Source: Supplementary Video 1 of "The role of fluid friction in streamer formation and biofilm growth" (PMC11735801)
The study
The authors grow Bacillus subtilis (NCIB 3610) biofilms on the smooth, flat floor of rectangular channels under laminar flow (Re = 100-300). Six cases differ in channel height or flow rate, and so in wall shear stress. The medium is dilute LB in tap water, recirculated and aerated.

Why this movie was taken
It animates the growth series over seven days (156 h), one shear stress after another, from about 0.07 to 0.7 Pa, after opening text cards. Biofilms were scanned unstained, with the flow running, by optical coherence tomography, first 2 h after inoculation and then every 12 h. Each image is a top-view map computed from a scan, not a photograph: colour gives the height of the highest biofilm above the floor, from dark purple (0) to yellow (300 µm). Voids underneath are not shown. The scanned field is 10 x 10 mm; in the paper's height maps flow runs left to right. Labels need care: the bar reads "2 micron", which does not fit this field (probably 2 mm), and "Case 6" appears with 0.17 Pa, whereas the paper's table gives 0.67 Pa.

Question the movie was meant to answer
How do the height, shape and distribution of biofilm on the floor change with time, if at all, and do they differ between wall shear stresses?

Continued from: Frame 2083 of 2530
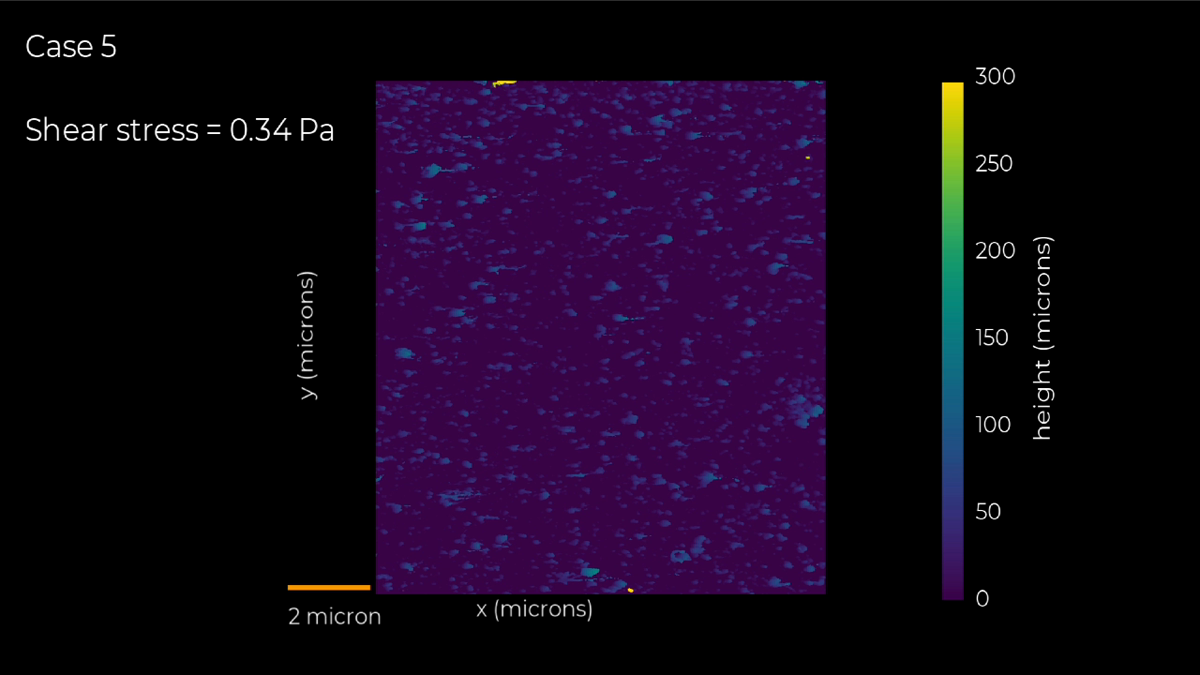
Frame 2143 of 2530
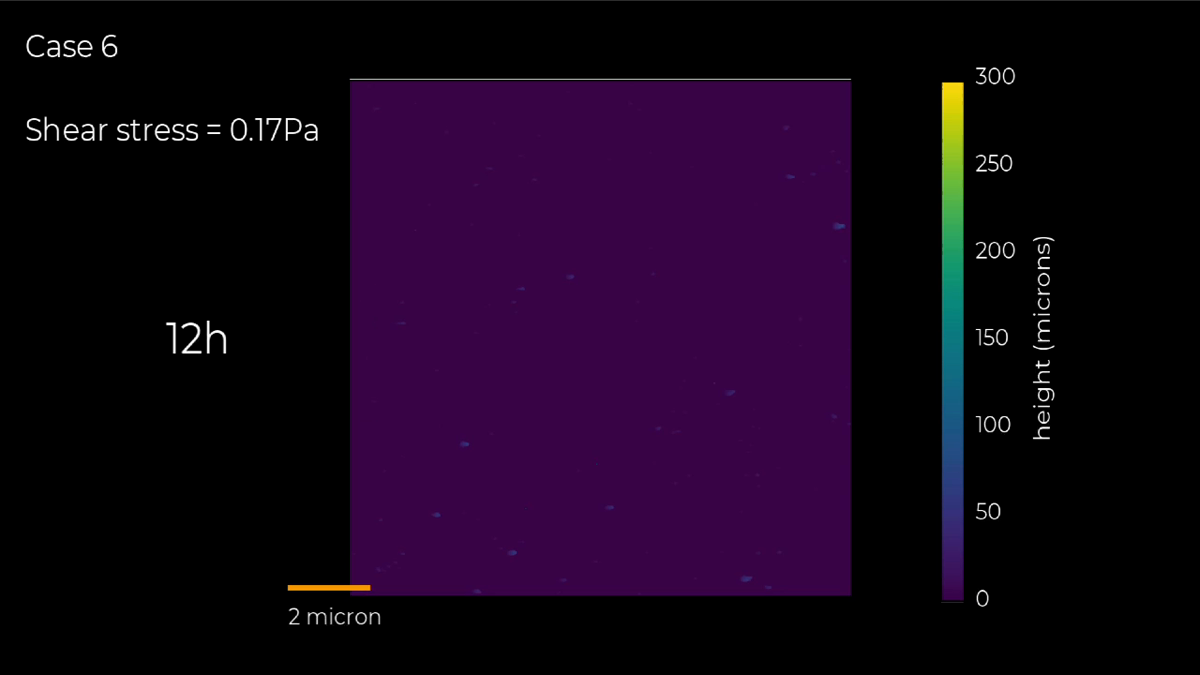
A sixth, separate biofilm begins here, labelled 0.17 Pa but probably 0.67 Pa according to the paper's table, and *B. subtilis* has its sparsest visible foothold yet at 12 h. About a dozen small microcolonies stand out, the largest some 0.3 mm long if the bar is 2 mm and mostly below about 100 µm high, with fainter specks between them. If 0.67 Pa is right, drag nearly double that of the fifth biofilm may be carrying cells off before matrix anchors them, or trimming young growth. Yet 0.27 Pa also started poorly and 0.34 Pa better, so inoculum and chance settlement remain alternatives, and thin cell layers would still read as bare. The few founders that held are compact or slightly elongated along the flow, without streamers.

The map at 0.34 Pa is now confirmed as 144 h, so the microcolonies there kept their footholds at least that long.

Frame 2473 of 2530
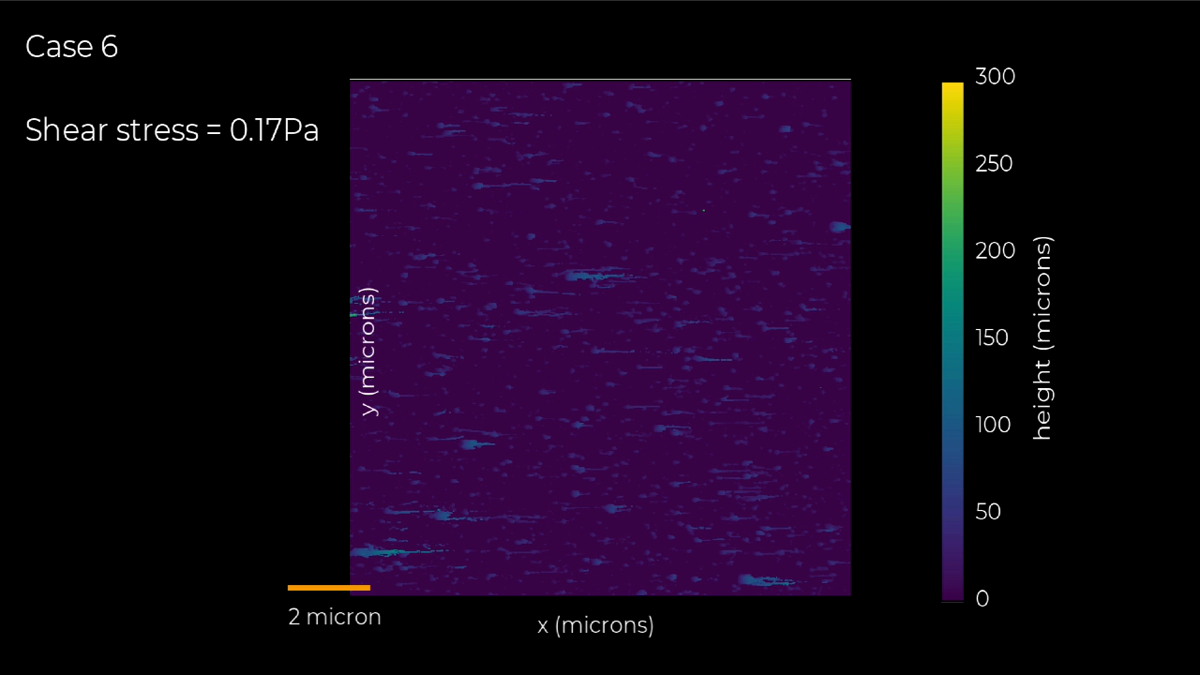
The sixth biofilm, probably at 0.67 Pa, expands after a long delay and is still building when those at 0.07 and 0.14 Pa had long settled. Between 12 and 24 h about a third of its dozen or so visible *B. subtilis* founders vanish, some around 60 µm high, so anchorage is at first incomplete; the remainder then hold their places. They thicken little through 48 h. From then on low patches multiply across the floor, from about 35 at 48 h to 150 at 72 h, 310 at 96 h and over 400 in the unlabelled map, probably 144 h. The first short streamers trail founders by 48 to 60 h, many patches have them by 120 h, and the longest, at the upstream edge, reaches about 1.6 mm.

Strong drag probably strips young growth until enough matrix accumulates to resist it; the few founders may then shed cells that reseed downstream or return with the recirculating medium. A small inoculum simply taking longer to reach detectable thickness would look similar.

Most biomass remains below about 90 µm, and only about 3% of the floor stands above 30 µm, with taller streaks near the upstream edge that may be tails lifting from patches outside the field. If 0.67 Pa is right, these long streamers weaken my suggestion that drag broke them at 0.34 Pa. After the early losses no sizeable patch is visibly lost.

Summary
*Bacillus subtilis* founders, probably held by matrix, grow into separate microcolonies while flow reshapes soft biomass and removes some. At 12 h every biofilm was patchy, and none became a continuous film. At 0.07 Pa, microcolonies thickened, trailed streamers and nearly stopped changing by about 60 h, with peaks of 250-300 µm. At 0.14 Pa, a sparse start was largely overcome by 72 h. The 0.17 Pa biofilm started well, lost about a tenth of its microcolonies by 24 h, shrank to 48-60 h, then spread again from 96 h and roughened. At 0.27 Pa the biofilm recovered from a poor start, grew fast to about 60 h and went on spreading slowly to the end, mostly below 100 µm. At 0.34 Pa, a standstill to 84 h was followed by filling-in that continued to the end. The sixth biofilm, probably 0.67 Pa, lost about a third of its few founders by 24 h, expanded from 48-60 h and was still growing at the end. Once past 24 h, most founders kept their footholds and no large-scale sloughing was seen, though a few clumps vanished or shifted. Steady height could mean growth balanced by erosion, or starvation or sporulation; the maps cannot distinguish these.

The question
Partly answered. Height, shape and distribution clearly change with time: compact microcolonies thicken, new patches become detectable and streamers usually form (frames 181-517, 583-901, 1375-1717, 2143-2473). Only the two lowest stresses reach a plateau; the three highest are still gaining cover slowly in the last maps. Final amount also differs: at 144 h the share of floor above 30 µm is about 28, 10, 11, 7, 6 and 3% from the first to the sixth case, and the mean height about 22, 7, 10, 5, 4 and 2 µm; leaving out the tall specks at 0.17 Pa (1321) brings that case to about 7. Biomass therefore falls with stress, mainly through smaller and lower patches and a later start. Early foothold does not fall steadily, and 0.17 Pa behaves differently (967-1321). One run per stress, varying channel height and flow rate, missing 2 h maps and the doubtful Case 6 label prevent attributing this to shear alone. In a replicated study of the same species, growth began more slowly at 0.27 than at 0.05 Pa, but no shear effect on structure was statistically supported [PMC9699539].

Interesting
1. Anchorage seems to mature after the first day (fairly sure that founders vanish, cause uncertain). Founders are lost between 12 and 24 h at 0.17 Pa and in the sixth case, with few or none elsewhere; later, microcolonies keep their footholds for days. Matrix may need that time to glue clumps down. Compare *epsA*, *tasA* and wild-type strains under a brief flow step at 12 h and 36 h, tracking labelled cells and effluent counts.

2. After standing still, biofilms at 0.17 and 0.34 Pa both gain about 40% in cover between 84 and 96 h, and the other cases also step up then (the step is clear, its meaning is not). Renewed medium, reseeding or a change in scan sensitivity could each do this. Log medium changes and scan a fixed test target beside the biofilm.

3. Founders at 0.27 Pa already lie in flow-aligned rows at 12 h, far more than chance would give (cause uncertain). Shed cells may reattach in the same lane, or a surface scratch may shelter them. Mix two fluorescent strains to test whether rows are clonal, and repeat on a rotated floor.

4. The 0.17 Pa biofilm roughens from 96 h into broken, tall, flow-aligned specks (low confidence that this is growth). It may mean lifted filaments, passing flocs or scan noise. Replicate with fast repeated OCT cross-sections and floc counts.

